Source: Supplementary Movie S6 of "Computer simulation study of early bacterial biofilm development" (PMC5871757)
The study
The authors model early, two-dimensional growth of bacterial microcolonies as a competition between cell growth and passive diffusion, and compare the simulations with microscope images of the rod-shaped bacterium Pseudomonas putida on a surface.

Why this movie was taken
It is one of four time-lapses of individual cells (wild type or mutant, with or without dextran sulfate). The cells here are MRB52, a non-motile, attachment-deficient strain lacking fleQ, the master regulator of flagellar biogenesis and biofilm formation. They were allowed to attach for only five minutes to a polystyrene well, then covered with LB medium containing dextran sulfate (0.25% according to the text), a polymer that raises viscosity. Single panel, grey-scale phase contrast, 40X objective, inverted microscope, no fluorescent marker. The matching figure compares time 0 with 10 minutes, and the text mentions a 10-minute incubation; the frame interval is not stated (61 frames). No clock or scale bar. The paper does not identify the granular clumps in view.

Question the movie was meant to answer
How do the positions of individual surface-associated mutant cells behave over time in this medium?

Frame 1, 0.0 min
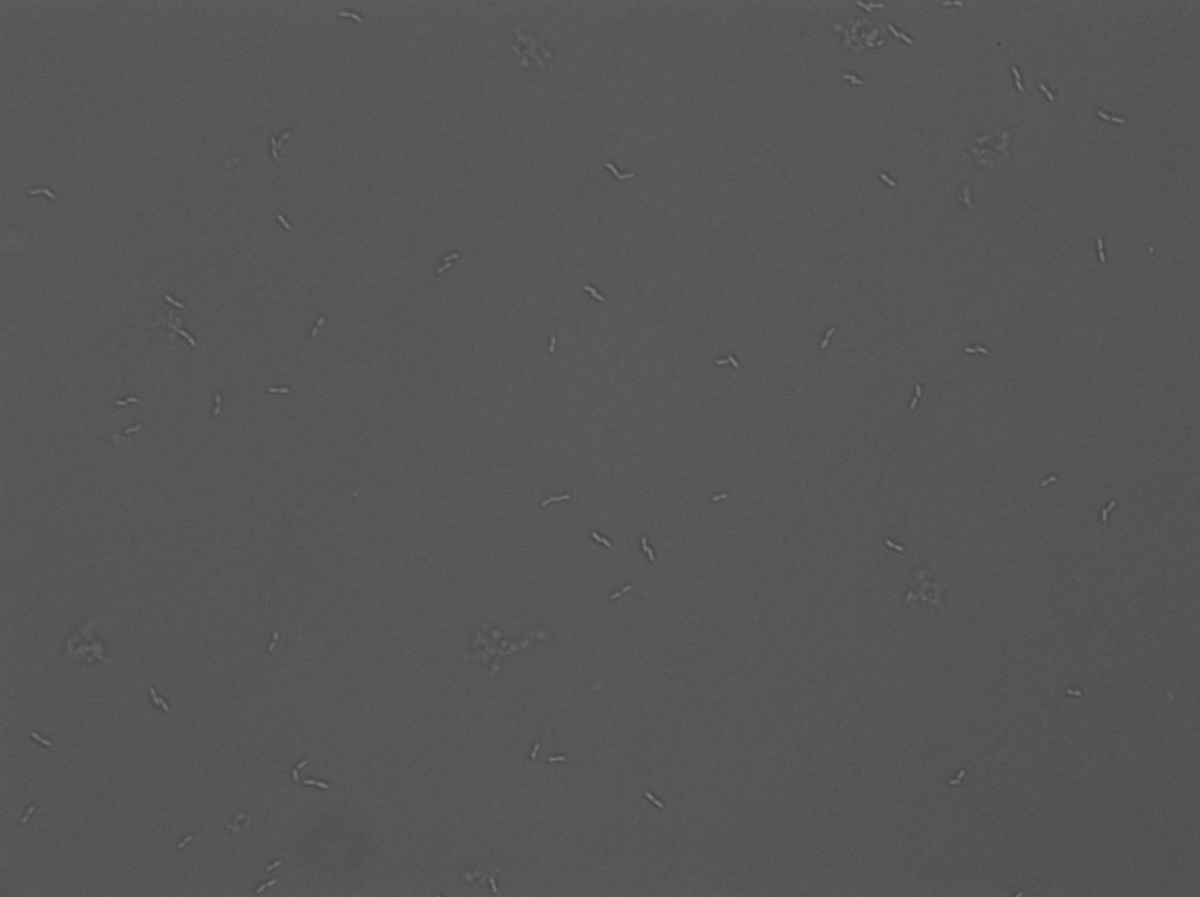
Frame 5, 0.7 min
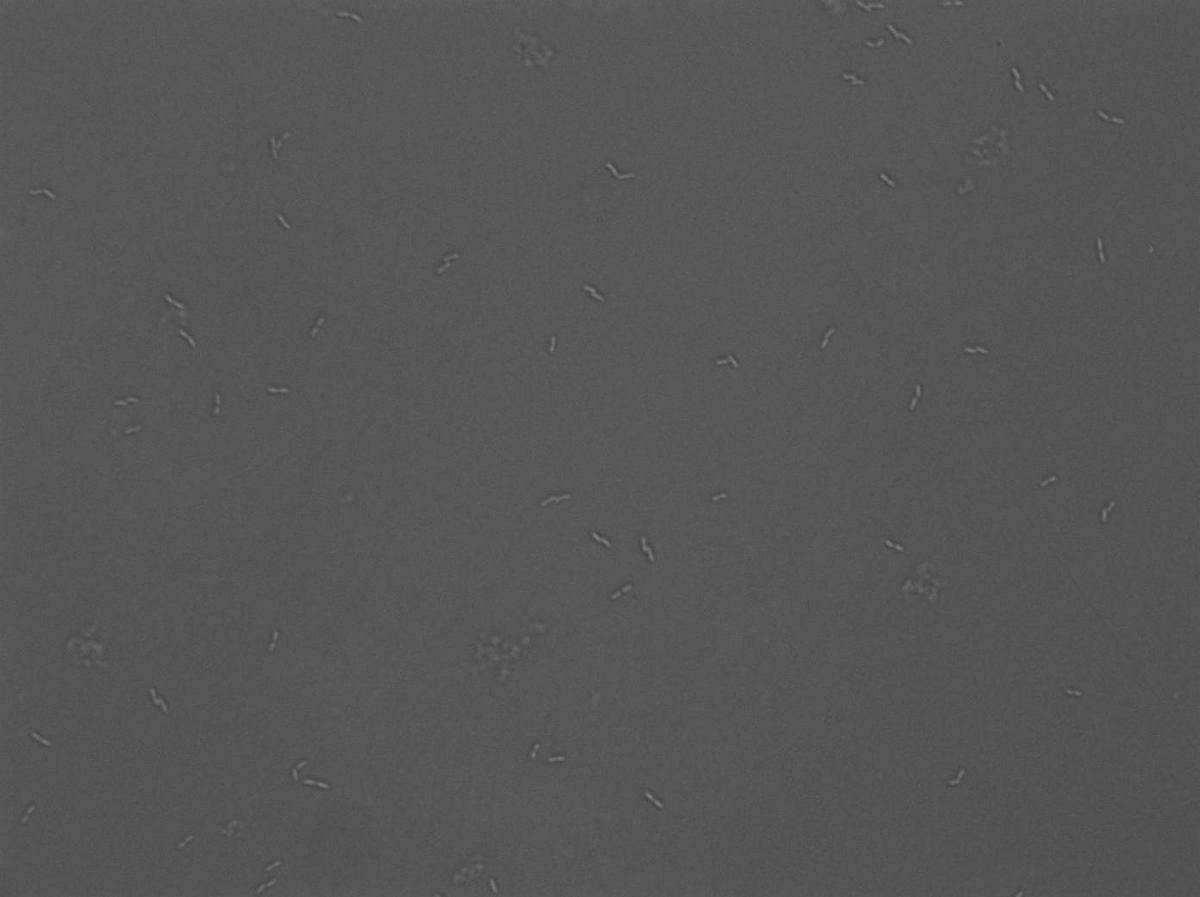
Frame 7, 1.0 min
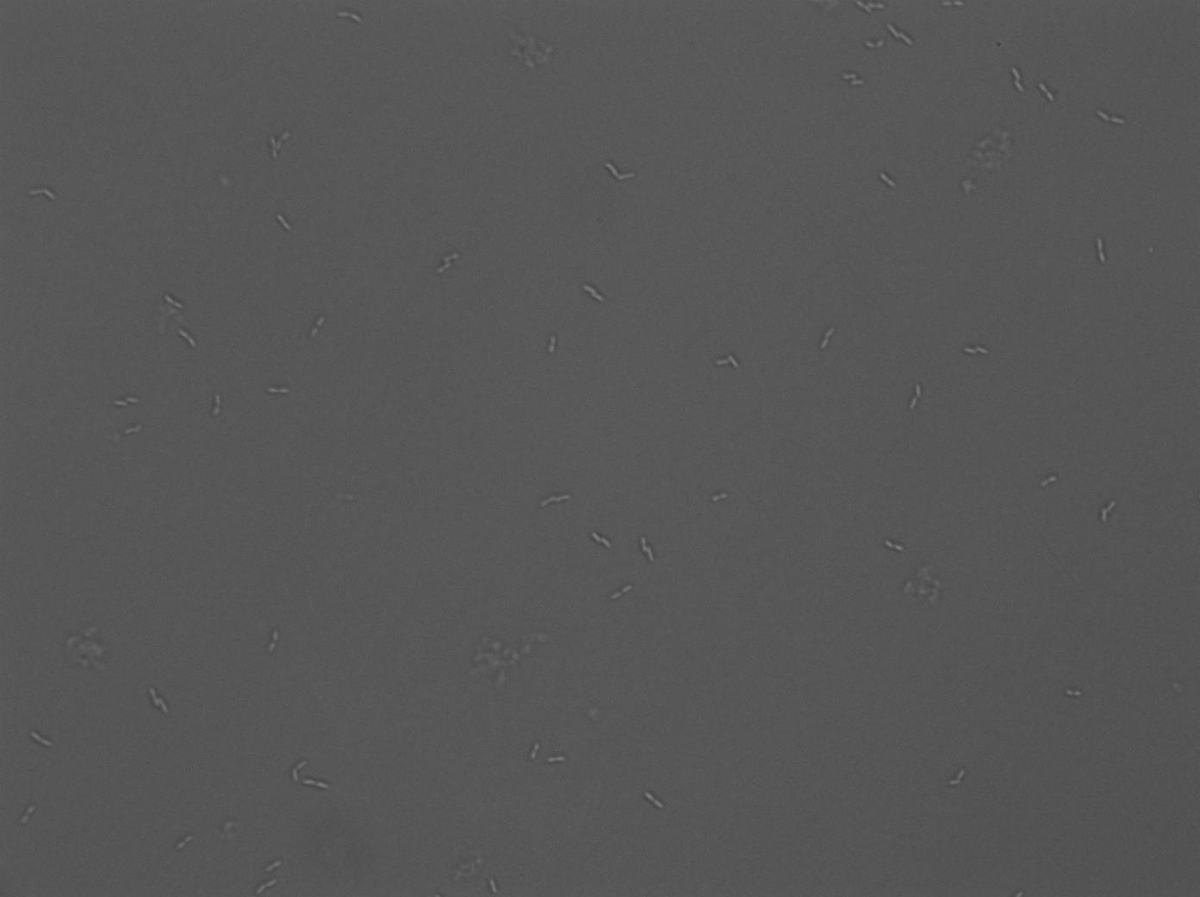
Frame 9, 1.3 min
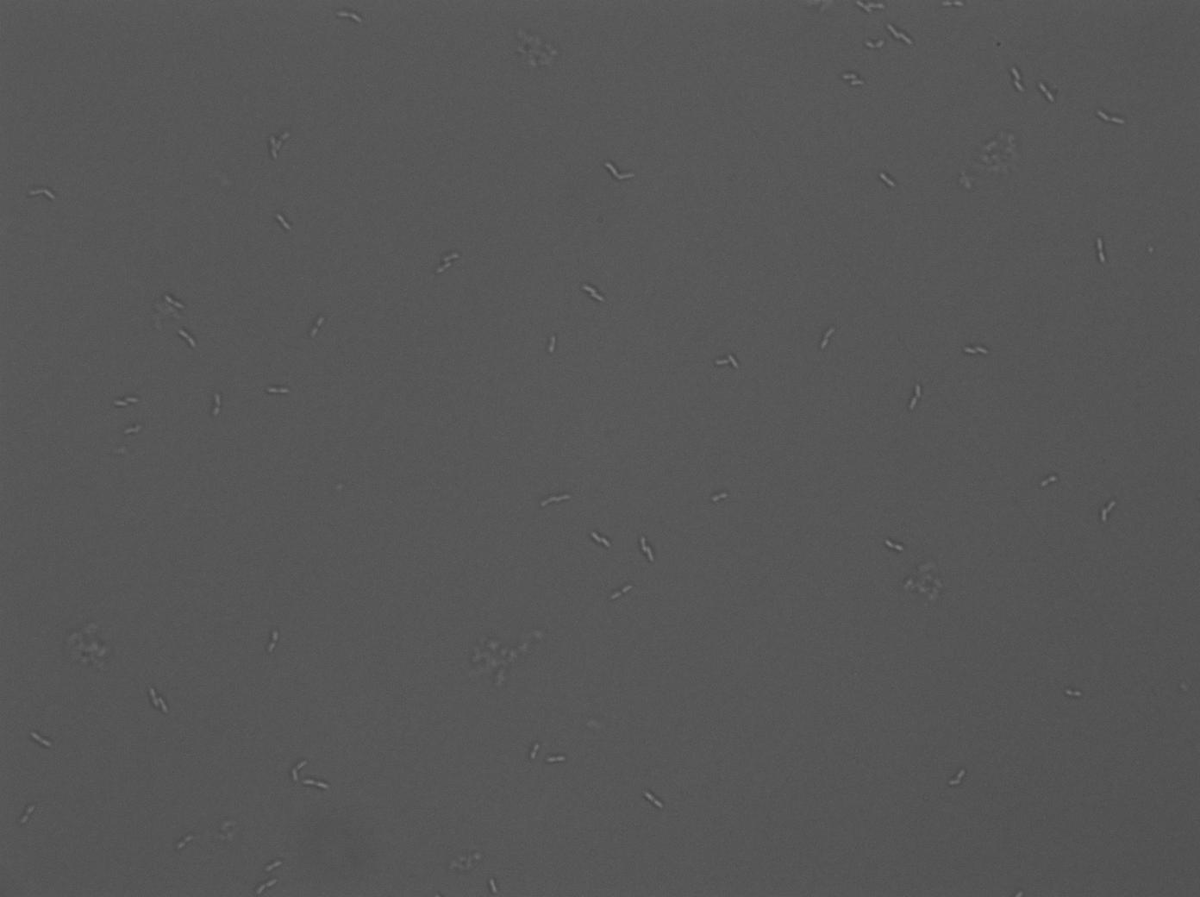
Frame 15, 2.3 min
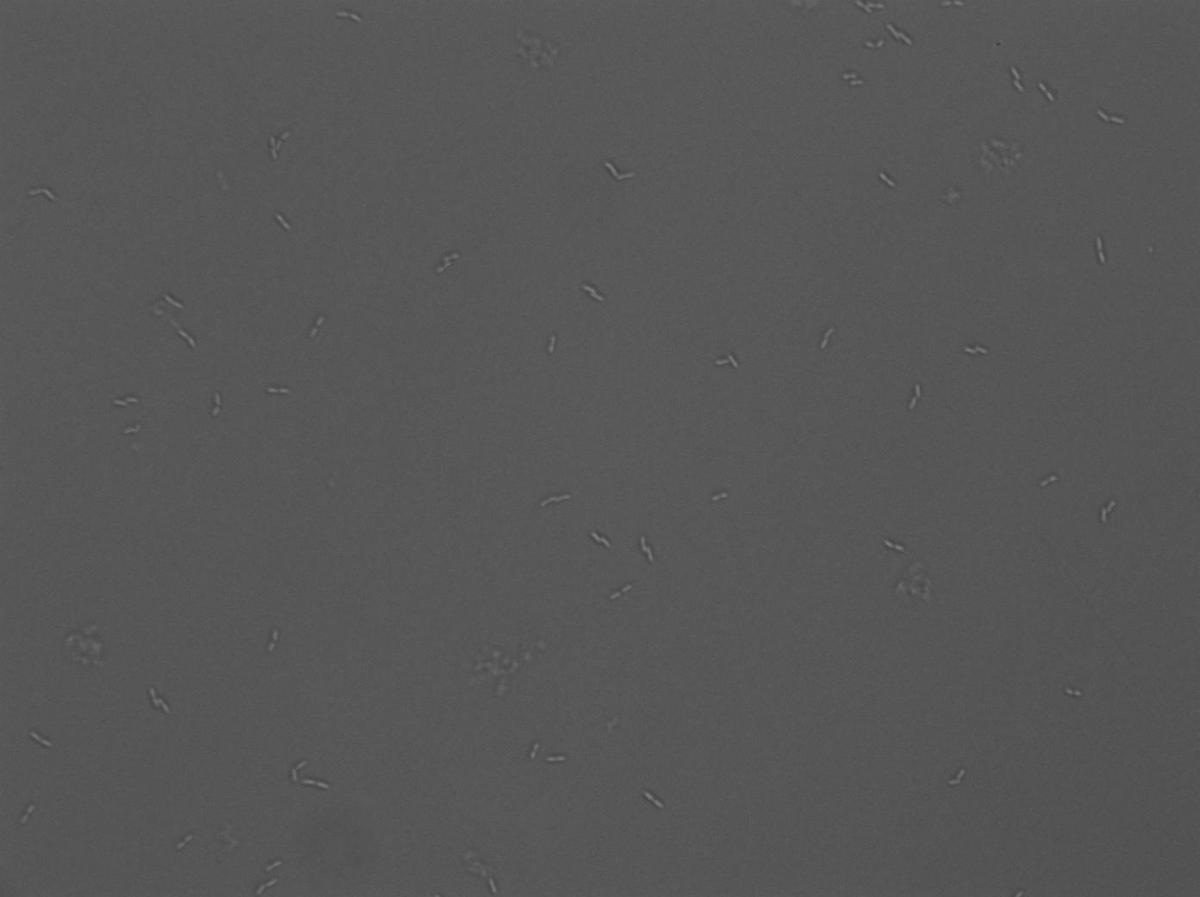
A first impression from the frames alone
Inner ends of sister cells slide past each other, so joined pairs become zigzags while staying in place. Seen: several pairs that start end to end with a small step become clear zigzags or Y shapes over ten minutes. The inner poles come to lie beside each other, while the pair as a whole barely moves. In the T-shaped pair, one cell's end grows past the junction. Known: a rod elongates along its side wall, so a cell held near its middle pushes both poles outward. Inference: if each sister is gripped separately by the surface, growth drives the two inner poles into each other and they must step aside. A free or easily sliding pair would just extend in line. The zigzag may therefore show that each daughter has its own grip, and it could be the first step from a chain to a side-by-side microcolony even without FleQ-driven adhesins. The notes mention pairs bending and sliding, but not that the motion could map where the grip lies.

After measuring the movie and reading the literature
Held sister bacteria grow past each other
In most sister pairs of surface-held bacteria that already had a small sideways step, the cells lengthened while their middles stayed about the same distance apart, so their touching ends slipped beside each other.

Three tests the claim needs could not be run: growth arrest, removal of dextran, and tracking of separated but unattached pairs. What follows is firm on the motion and tentative on its cause.

A rod lying on plastic has to put its new length somewhere. In this movie of Pseudomonas putida lacking fleQ, in dextran sulfate, the inner ends of many sister pairs slip beside each other. I fitted two rods to each isolated pair. All four named pairs gained overlap; in the T-shaped pair the mean core grew from 7.6 to 11.8 px while the centres stayed 10.5 to 10.4 px apart. Among 14 pairs that already had a sideways step, the gap between inner ends shrank in 13; centre separation rose by only 0.10 of the elongation [-0.04, 0.20]. The fourteenth swung apart. Wild-type cells in dextran did the same in 11 of 11 stepped pairs, so this is not a mutant trait.

Some measurements limit the story. Most zigzags were already offset in frame 1, and the step itself widened little. Of pairs starting in line, 3 of 7 here and 7 of 24 in wild type became clearly stepped; the rest mostly extended in line, many apparently not yet separated. The slanted and upright named pairs even drew together, as partial holding at the outer ends would do. Without dextran, mutant pairs of intermediate length showed no steps in 22 sightings, but longer ones did in 11 of 22, and free daughters may have drifted out of the count.

The motion does not map a grip. The still point of each cell is near its middle on average (0.03; about 20 of 28 cells within a quarter length). A central grip or even friction would both do this, and friction is simpler.

The paper credits viscosity. Six of six clumps travelled 9-48 px in the same liquid while cell centres moved about 0.9 px. That favours attachment, but flow could carry clumps, so it remains inference.

Fig. 6 already displays the zigzags as start-end overlays and mentions growth only as a reason for imperfect overlap. Surface-dependent sliding of sisters is known in E. coli. The nearest paper, Duvernoy and colleagues, measured the same displacement and found old-pole adhesion with rapid buckling. What is left as new is gradual sliding about nearly fixed centres in P. putida under dextran sulfate: a new case of a known kind.

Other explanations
1. Even attachment or friction along each cell (about 60%). For: still point near the middle in about 20 of 28 and 22 of 22 cells. Against: sudden swings.
2. One discrete grip per daughter near its middle (about 15%). For: still point stable in time, rho 0.76 and 0.50. Against: not distinguishable from 1; no reason for a grip to be central.
3. Old-pole holding with buckling (about 10% as main cause during these frames). Predicts ratio -1 and still point +0.5; measured 0.10 and 0.03. For: slanted and upright pairs at about -0.35, so partial outer-pole holding is possible in some. It may also have made the initial steps before frame 1, and outward pushing by the sister could mask it.
4. Viscous drag only, the paper's reading (about 12%). Also keeps centres fixed while growing. Against: clump motion in the same liquid, with the flow caveat.
5. Artefact (about 3%). Drift is about 1 px and the same fit gives about 1 for in-line pairs.

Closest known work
Nearest: PMC5856753 (opened), Duvernoy 2018, E. coli and P. aeruginosa between agarose and glass. Same: substrate-held daughters rearrange after division; centre displacement per elongation used to locate adhesion. Differs: old-pole adhesion with rapid buckling; here gradual overlap with centres nearly fixed and no average polarity.
PMC2818839 (opened): E. coli daughters slide side by side on agar, not in liquid, also without flagella; substratum interaction held responsible. No overlap-versus-elongation measure in the passages read.
PMC3498271 (opened): side-by-side sliding and 4-cell arrays in E. coli O157:H7 on agar.
PMC5026340 (opened): fleQ mutant of P. putida showed Brownian motion and no significant attachment on polystyrene in LB.
PMC9243289 (not opened, abstract opening seen): depletion by polymers, a lead only.
Left as new: the fixed-centre measurement in P. putida under liquid with dextran sulfate, including a fleQ mutant.

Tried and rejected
Drift and field distortion: removed by median and affine fits, result unchanged. Old-pole anchoring as the general driver: wrong size, though two hand-fitted pairs lean that way. Handedness: none clear. Mutant-specific effect: rejected, since wild type in dextran does the same; but mutant pairs moved more (median residual 0.56 versus 0.21 px), so they are less firmly held. S3: out of focus. My first draft said all three refuters failed; that was too strong, because the unattached-pair test is not clean. Automatic fits of clumps, degenerate or very unequal pairs were excluded by fixed rules, including a pair at (1048,480) that swung apart.

